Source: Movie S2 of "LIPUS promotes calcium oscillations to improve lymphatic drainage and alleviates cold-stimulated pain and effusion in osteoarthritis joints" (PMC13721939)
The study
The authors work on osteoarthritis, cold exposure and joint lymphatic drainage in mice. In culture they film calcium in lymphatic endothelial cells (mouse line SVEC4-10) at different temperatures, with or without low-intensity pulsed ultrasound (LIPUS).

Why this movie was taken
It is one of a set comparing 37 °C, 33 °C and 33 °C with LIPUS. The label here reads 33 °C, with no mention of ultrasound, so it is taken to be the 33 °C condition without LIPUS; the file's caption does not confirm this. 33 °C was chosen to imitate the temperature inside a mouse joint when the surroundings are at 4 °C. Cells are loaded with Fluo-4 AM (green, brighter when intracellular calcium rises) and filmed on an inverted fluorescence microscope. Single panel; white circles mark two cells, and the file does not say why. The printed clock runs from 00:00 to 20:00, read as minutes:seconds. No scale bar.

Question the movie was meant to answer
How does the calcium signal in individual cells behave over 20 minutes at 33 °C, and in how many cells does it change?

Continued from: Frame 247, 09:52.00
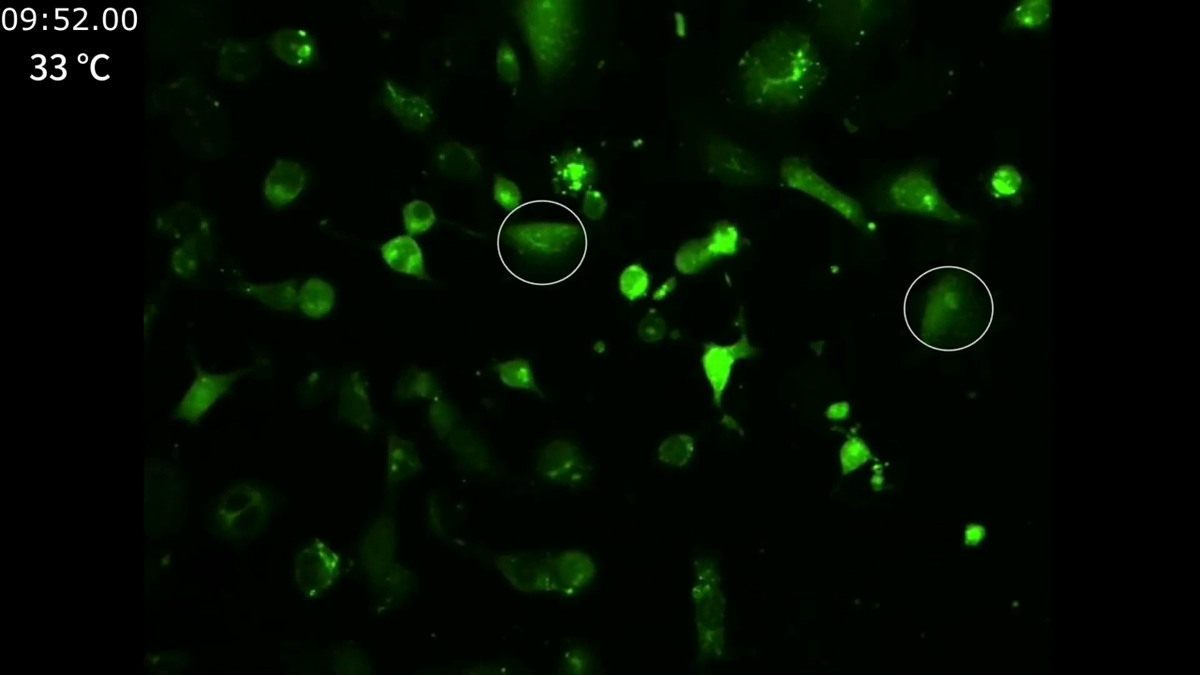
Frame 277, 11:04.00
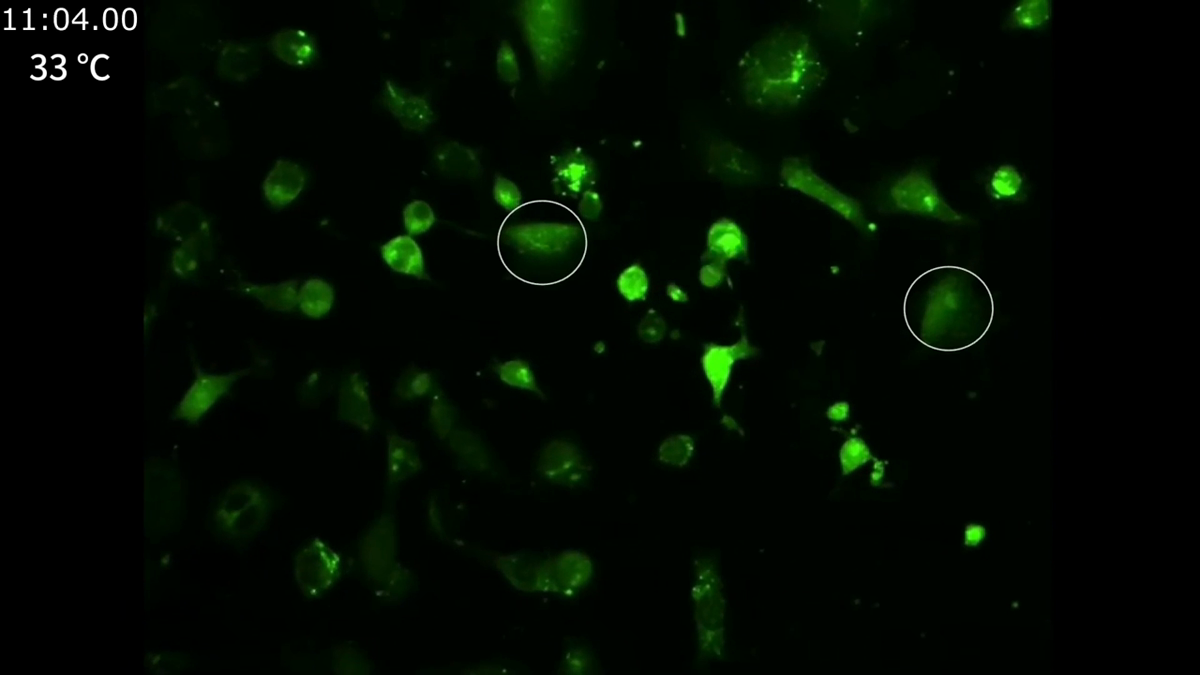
The middle cell of the dim chain ends its small Fluo-4 rise: it stays about 18% up until 10:08 and is back at its earlier level by 10:16, so the episode lasts roughly half a minute. The onset and return within single images, without spread to the lower neighbour, fit a brief, cell-confined calcium transient followed by pump-driven recovery. Both circled cells show no transient, while their slow dimming reaches about 12% and 18%.

The bright cell above the branched one now appears to reverse the cytoplasmic flow of the last interval. Its large lobe rounds up and becomes waisted where it joins the head by 10:24, then shrinks as the head regains a rounder outline by 10:48. By 11:04 only a small lobe remains, lying below the head rather than to its lower side. Reassembled cortical actomyosin around the bleb probably squeezes cytoplasm back through the neck. The return takes about a minute, similar to the outflow and in the range of 1 to 2 minutes reported for bleb retraction in other cells (PMC4632591). The lobe's new position suggests pivoting, though replacement by a new bleb is possible.

The branched cell's lower process now looks separated from the cell, its connecting thread too thin or dim to see. The small body nearby shortens and tilts the other way, again like a tumbling fragment.

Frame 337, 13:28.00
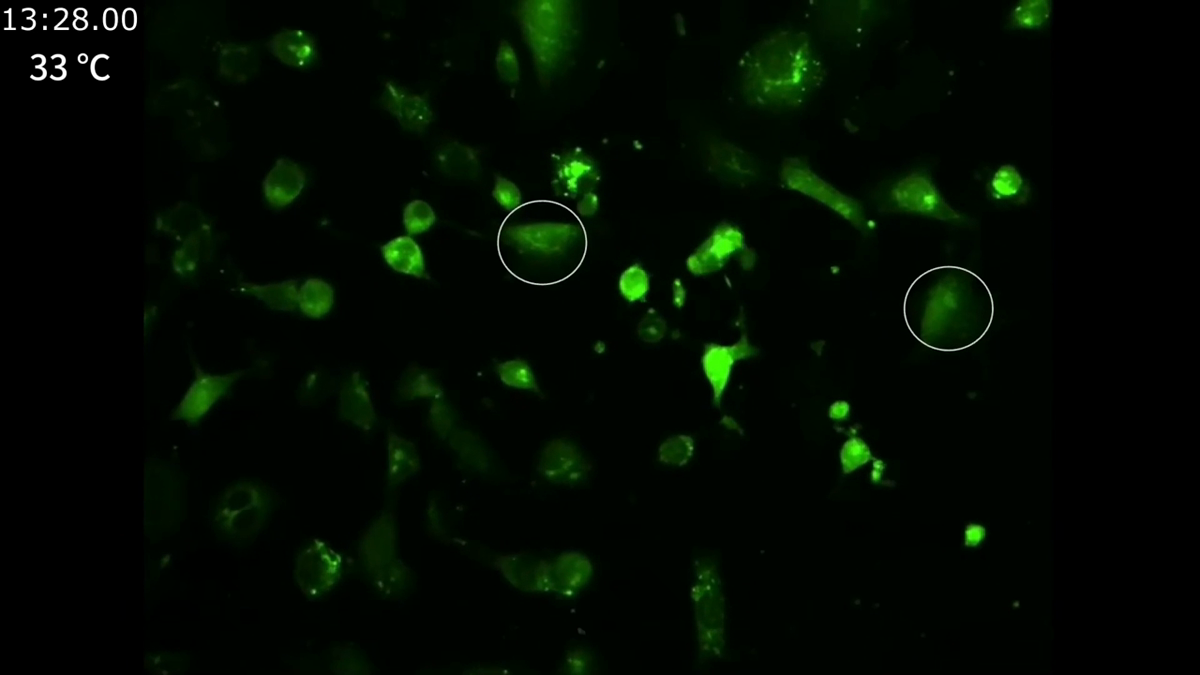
The circled cells come close to signalling here, but only just. The one toward the edge of the sparse side brightens by about 4 to 5% at 12:16 and returns over roughly the following 40 seconds, while most cells do not change; this could be a very small calcium rise or a slight local thickening. The other circled cell shows no such step, and both end about 15 to 17% below their opening level. In the dim chain, the upper cell is about a tenth brighter from 11:04 to 12:32, but its bright region moves as its edge reshapes, so thickness explains it as well as calcium.

The bright cell above the branched one finishes withdrawing its lower lobe by 11:52 while putting out a short pointed projection on the opposite side. A small bright knob on the lower side then persists through 13:04, as a dim flap forms and changes shape across the cell. By 13:28 the knob has given way to a broad, bright extension. Protrusions on two sides at once fit a cortex that yields at several places rather than at one fixed weak site. This extension is brighter than most earlier lobes, so thick, dye-rich cytoplasm probably entered it; a local calcium rise cannot be excluded, but nothing flares across the whole cell.

The small body nearby keeps turning between lengthwise and end-on views, further support for a tumbling fragment.

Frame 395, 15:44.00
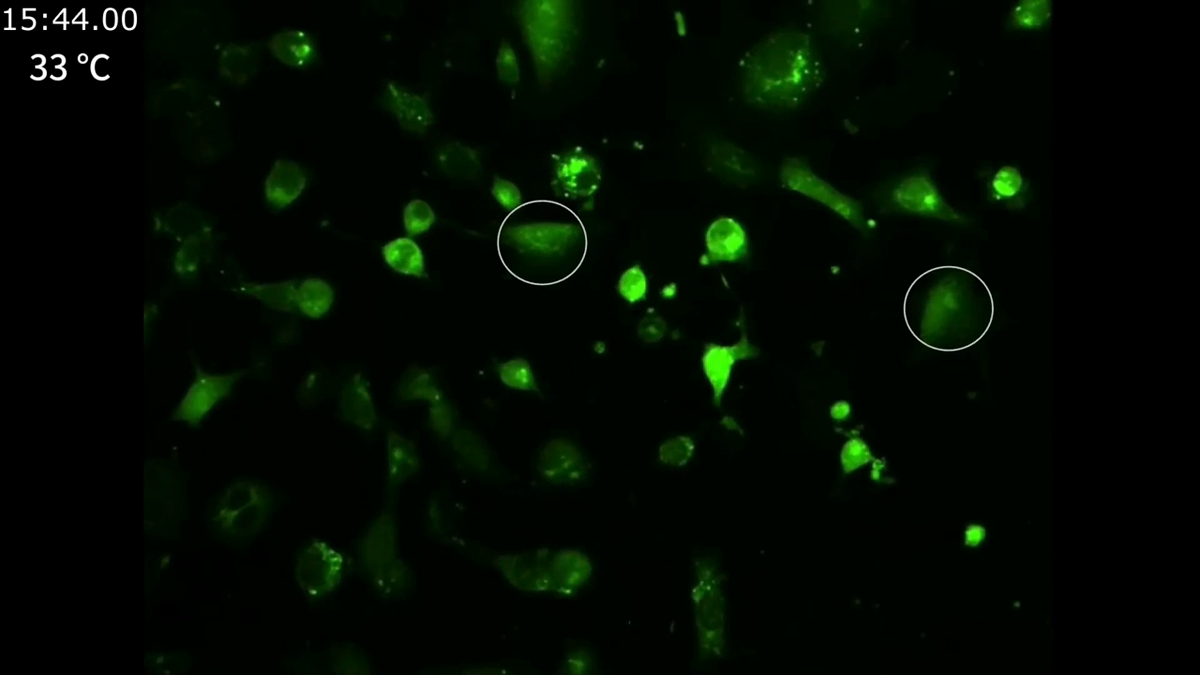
The middle cell of the dim chain signals again: its Fluo-4 rises by about a tenth at 15:20 and reaches about 25% above its preceding level by 15:44, while its lower neighbour stays flat. A second rise in the same cell favours repeated calcium release or entry over a chance flicker, though the cell also looks slightly narrower, so thickening may add to it. Both circled cells show no transient and stay about 15 to 17% below their opening level.

The bright cell above the branched one runs another bleb cycle. Its bright extension becomes a smooth, rounded lobe by 14:08, with a dim one opposite on a narrow neck. The dim lobe has largely gone by 14:56, when the larger one is already a small ball on a neck. By 15:20 only a knob remains and the head is large and round. The head gains size as the lobes shrink, so cortical actomyosin probably squeezes cytoplasm back in over about a minute, as in the earlier return. The head's bright rim and inner patch recur with rounding, which favours thickness and crowded organelles over a calcium spike.

The dim ball beside the punctate cell also shrinks to a faint remnant as that cell's outline rounds. Bleb retraction now seems likelier there, though defocus remains possible. The rod-shaped body near the top brightens in place a third time, and the small free body keeps tumbling.

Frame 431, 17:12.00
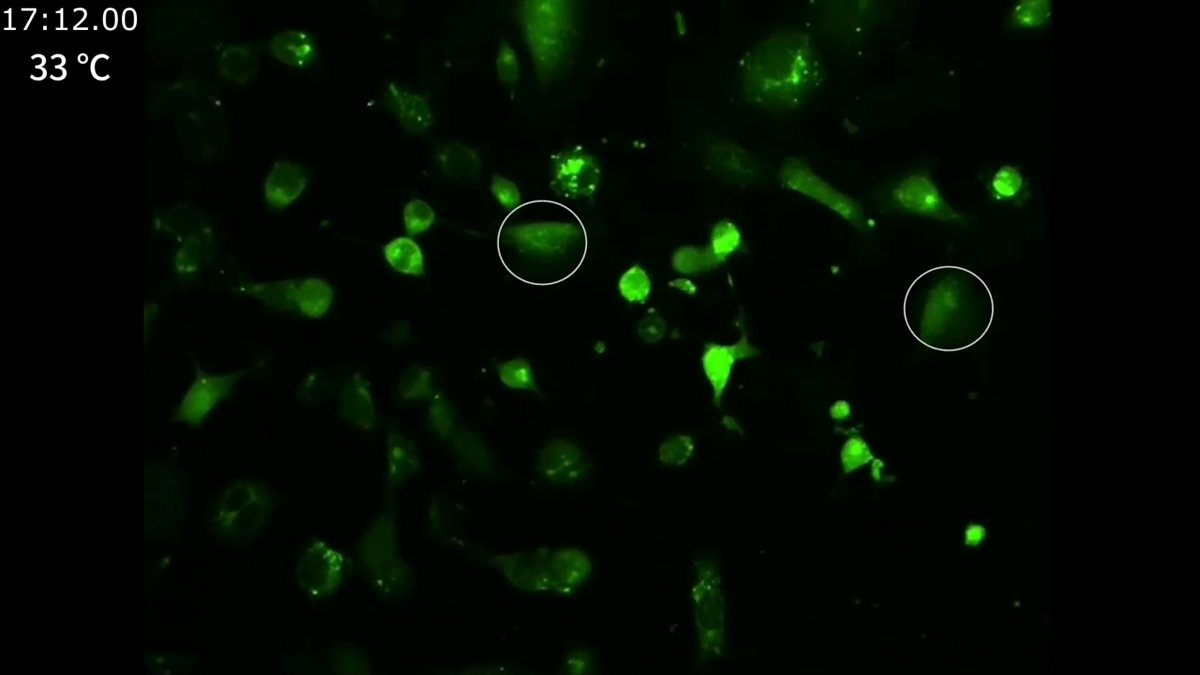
The middle cell of the dim chain holds its raised Fluo-4 after 15:44 and then declines slowly, still about 15% up at 17:12. This is much longer than its earlier half-minute episode, so sustained entry or slow removal may follow the initial rise; gradual flattening of the cell could look similar. The circled cells show no transient and are about 17% and 20% below their opening level.

The bright cell above the branched one begins another bleb cycle. Its residual knob flattens into a dim flap by 16:16, extends as a lobe by 16:40, and by 17:12 is a round-ended lobe joined to a much smaller head by a waist. Cortical contraction probably drives cytoplasm out of the head again, leaving the brightest, probably organelle-rich part behind.

The lobe emerges where the knob had been, which partly revives the idea of a preferred weak site. Large lobes near 09:52, 14:08 and now suggest a slow, irregular contractile oscillation, with no visible whole-cell calcium spike pacing it. The outflow takes nearly a minute, as before.

The small free body lengthens and turns, still like a tumbling fragment, and the neighbouring rounded cell becomes slightly rounder.

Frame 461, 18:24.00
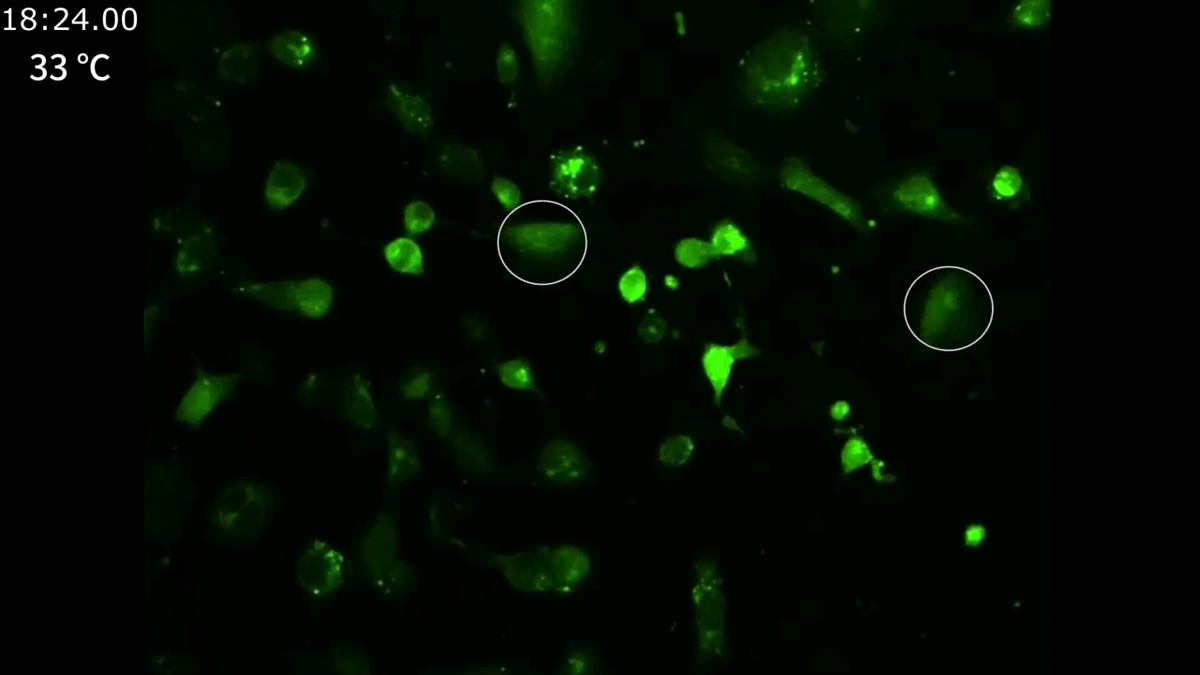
The bright cell above the branched one holds its large bleb rather than drawing it back. The lobe stays joined to the head by a waist for the whole 72 seconds and ends rounder and brighter, whereas earlier large lobes shrank within about a minute. Pressure is probably still pushing cytoplasm into it, or its new cortex is not yet strong enough to expel it; thickening or refocusing explains the brightening as well as local calcium does. The head becomes broader and irregular from 18:00, with a dim flap opposite the lobe by 18:24. The cortex therefore seems to yield on two sides again, which makes a single weak site less likely.

No new Fluo-4 transient or wave appears through 18:24. The middle cell of the dim chain keeps falling back toward its earlier level, as calcium removal would produce, and both circled cells are now 20 to 22% dimmer than at the opening.

The nearby small body turns compact by 17:20, then elongates and tilts from 17:44, still tumbling. The adjacent rounded cell becomes narrower and more oval by 18:24, by about a tenth in width, much as it was at 15:44, so this is a reversible contraction or tilt rather than a steady change, without a clear calcium flare.

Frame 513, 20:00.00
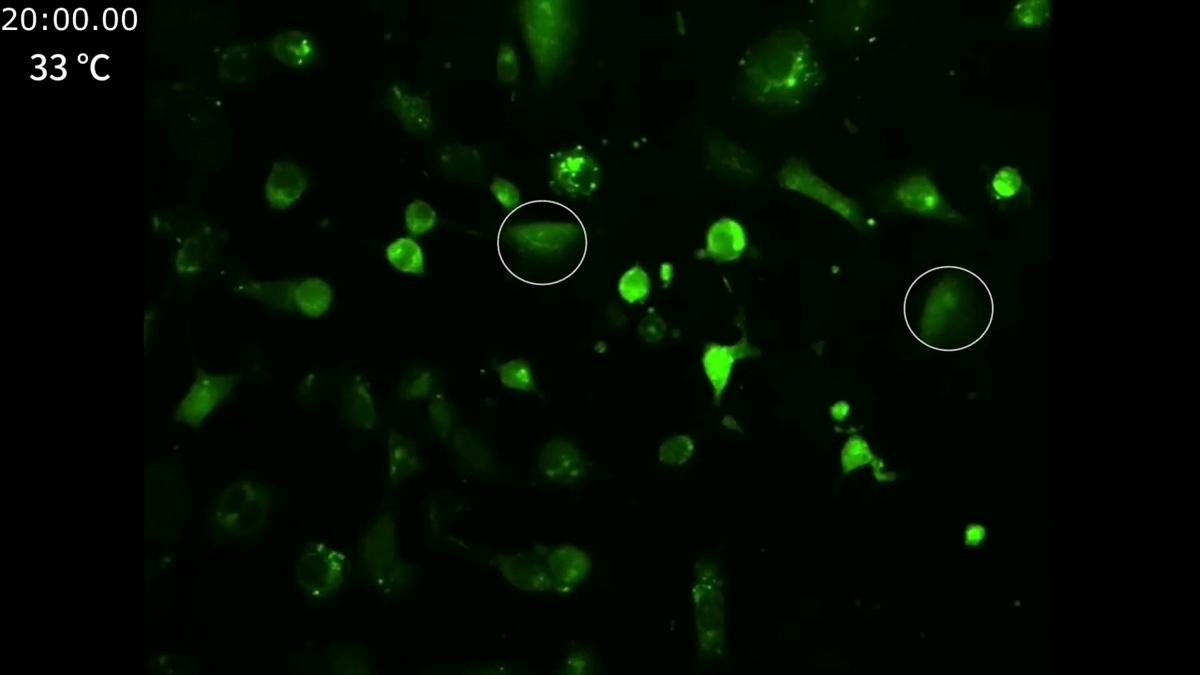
The bright cell above the branched one finally draws its large bleb back in. The lobe persists through 19:04 as the flap opposite becomes a second lobe. By 19:28 the first has shrunk to a small ball and the second is rounded on a neck, so contraction probably pushes cytoplasm partly from one bleb into the other. The second lobe dims by 19:52, and in the last images, when the clock already reads 20:00 but the cells still move, both lobes withdraw and the head becomes large and round, leaving only a faint knob. The delayed withdrawal shows that the long hold was temporary. The head's bright crescent again accompanies rounding, so thickness explains it as well as calcium does.

The circled cells end about 22 to 24% dimmer than they began, without a clear spike. Finer strands in the upper one could be organelles or a focus change. Across the visible images at 33 °C the clearest calcium candidates are the two rises in the middle cell of the dim chain, of about 18% and 25%, which neither its lower neighbour nor the circled cells share. Large whole-cell transients did not appear, though brief ones could fall between images about 14 seconds apart, and without the 37 °C movie the low activity cannot be attributed to cooling.

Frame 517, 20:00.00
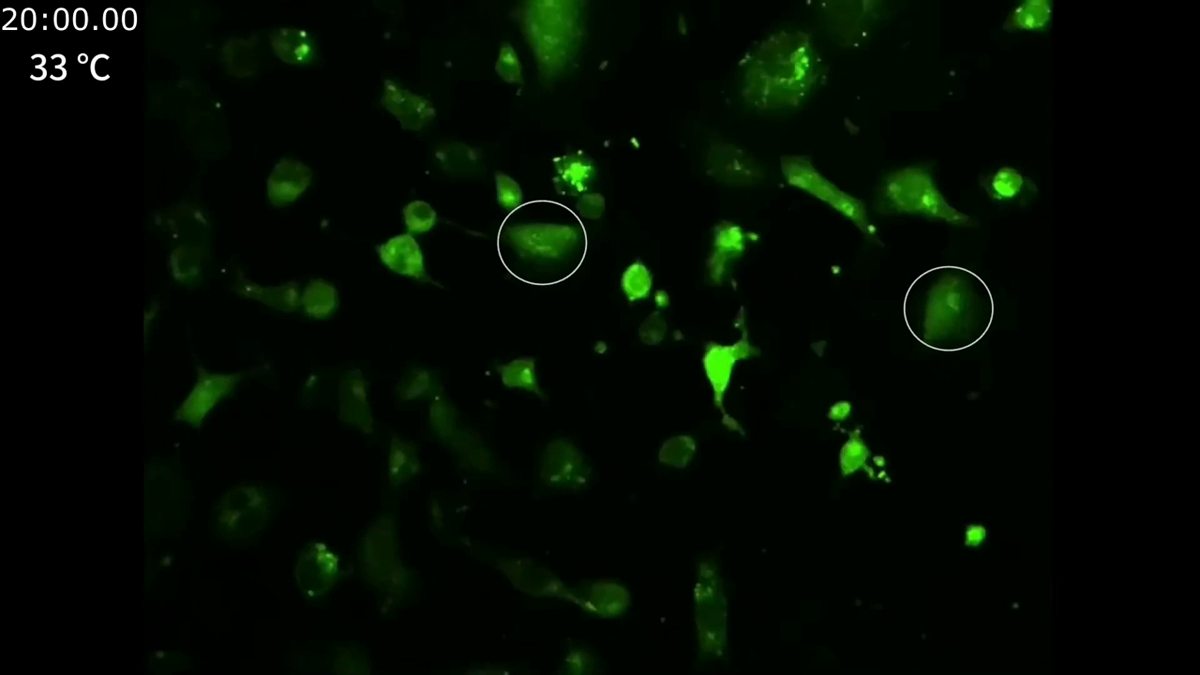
The cells probably did not change this way in real time. Between frames printed with the same 20:00 clock, many separate cells take new shapes in one step, then hold still. No shared contraction would do this, so the recording has most likely cut to another moment. The bright cell above the branched one again has its broad trailing part, the branched cell its attached lower process, and both circled cells their opening brightness, so this is almost certainly the opening image again. The jump therefore gives no rate and is not a calcium event.

Set side by side, the end and the beginning show what the 20 minutes changed. Both circled cells are about a quarter to a third brighter here than just before the cut, two spread cells near the second circle are brighter by as much or more and broader, and the lower pair is stretched apart on a thin tether instead of pressed together. Bleaching, dye loss, focus or falling calcium could cause the dimming, and weakening adhesion or contraction the retraction. Because some cells on the other side of the field were no dimmer at the end, bleaching alone does not explain it.

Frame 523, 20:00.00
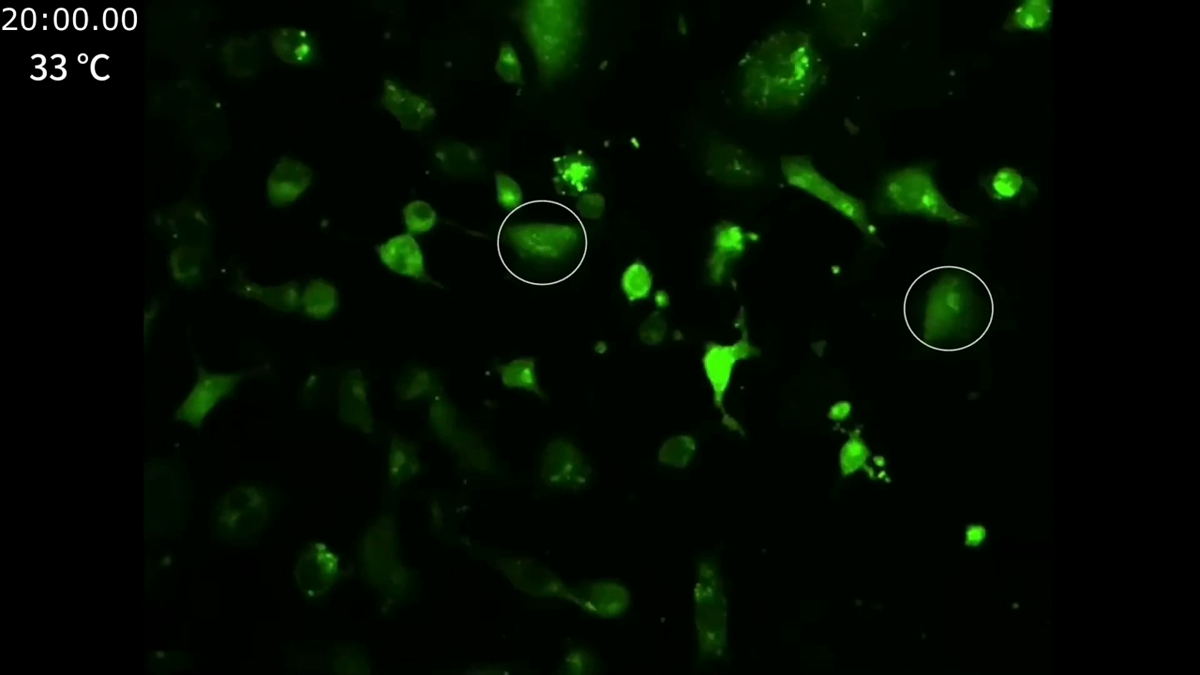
The cells show no change in Fluo-4 or shape here, and the stillness is probably not physiological. The bright cell above the branched one, which reshaped within tens of seconds whenever the recording was running, keeps exactly the same broad trailing part, and the small fragment near it stops tumbling. Living, blebbing cells would hardly all halt together while the clock stays at 20:00, so this is most likely one held image, as in the opening 80 seconds. It therefore adds no observation time and cannot count as further calcium quiet.

The evidence at 33 °C still comes from the moving part of the recording: no large whole-cell transient in either circled cell, slow dimming in both, two small rises in the middle cell of the dim chain, and repeated blebbing in one poorly attached cell.

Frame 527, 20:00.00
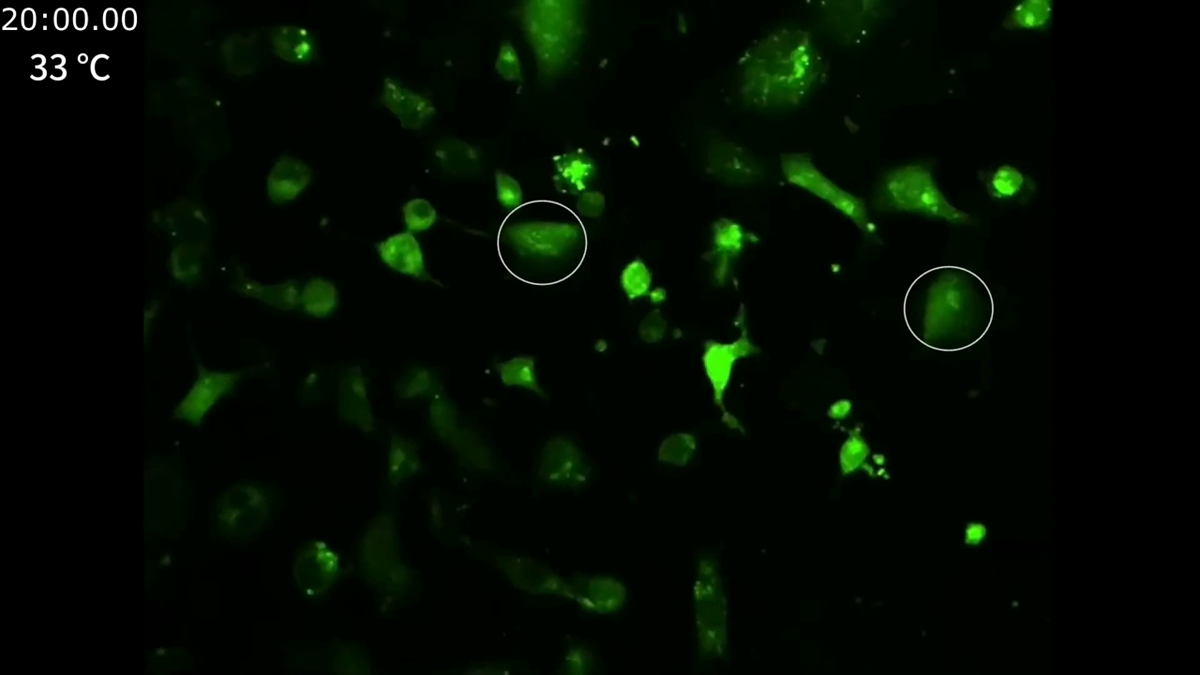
The bright cell above the branched one is not making a new movement: it repeats one from early in the recording. Its broad trailing part becomes thinner and forked as the small body moves in against the neighbouring rounded cell and the whole field shifts very slightly, the same combination I described at 01:36. Blebbing is too irregular to recreate all three together, so this is replayed footage under a clock stuck at 20:00, and should not be counted as a second event.

The replay confirms that the image after the cut was the opening one. Neither circled cell nor any neighbour shows a Fluo-4 spike within this step, as at the first showing, and the circled cells are at their early brightness, well above their level at the end of the running clock.

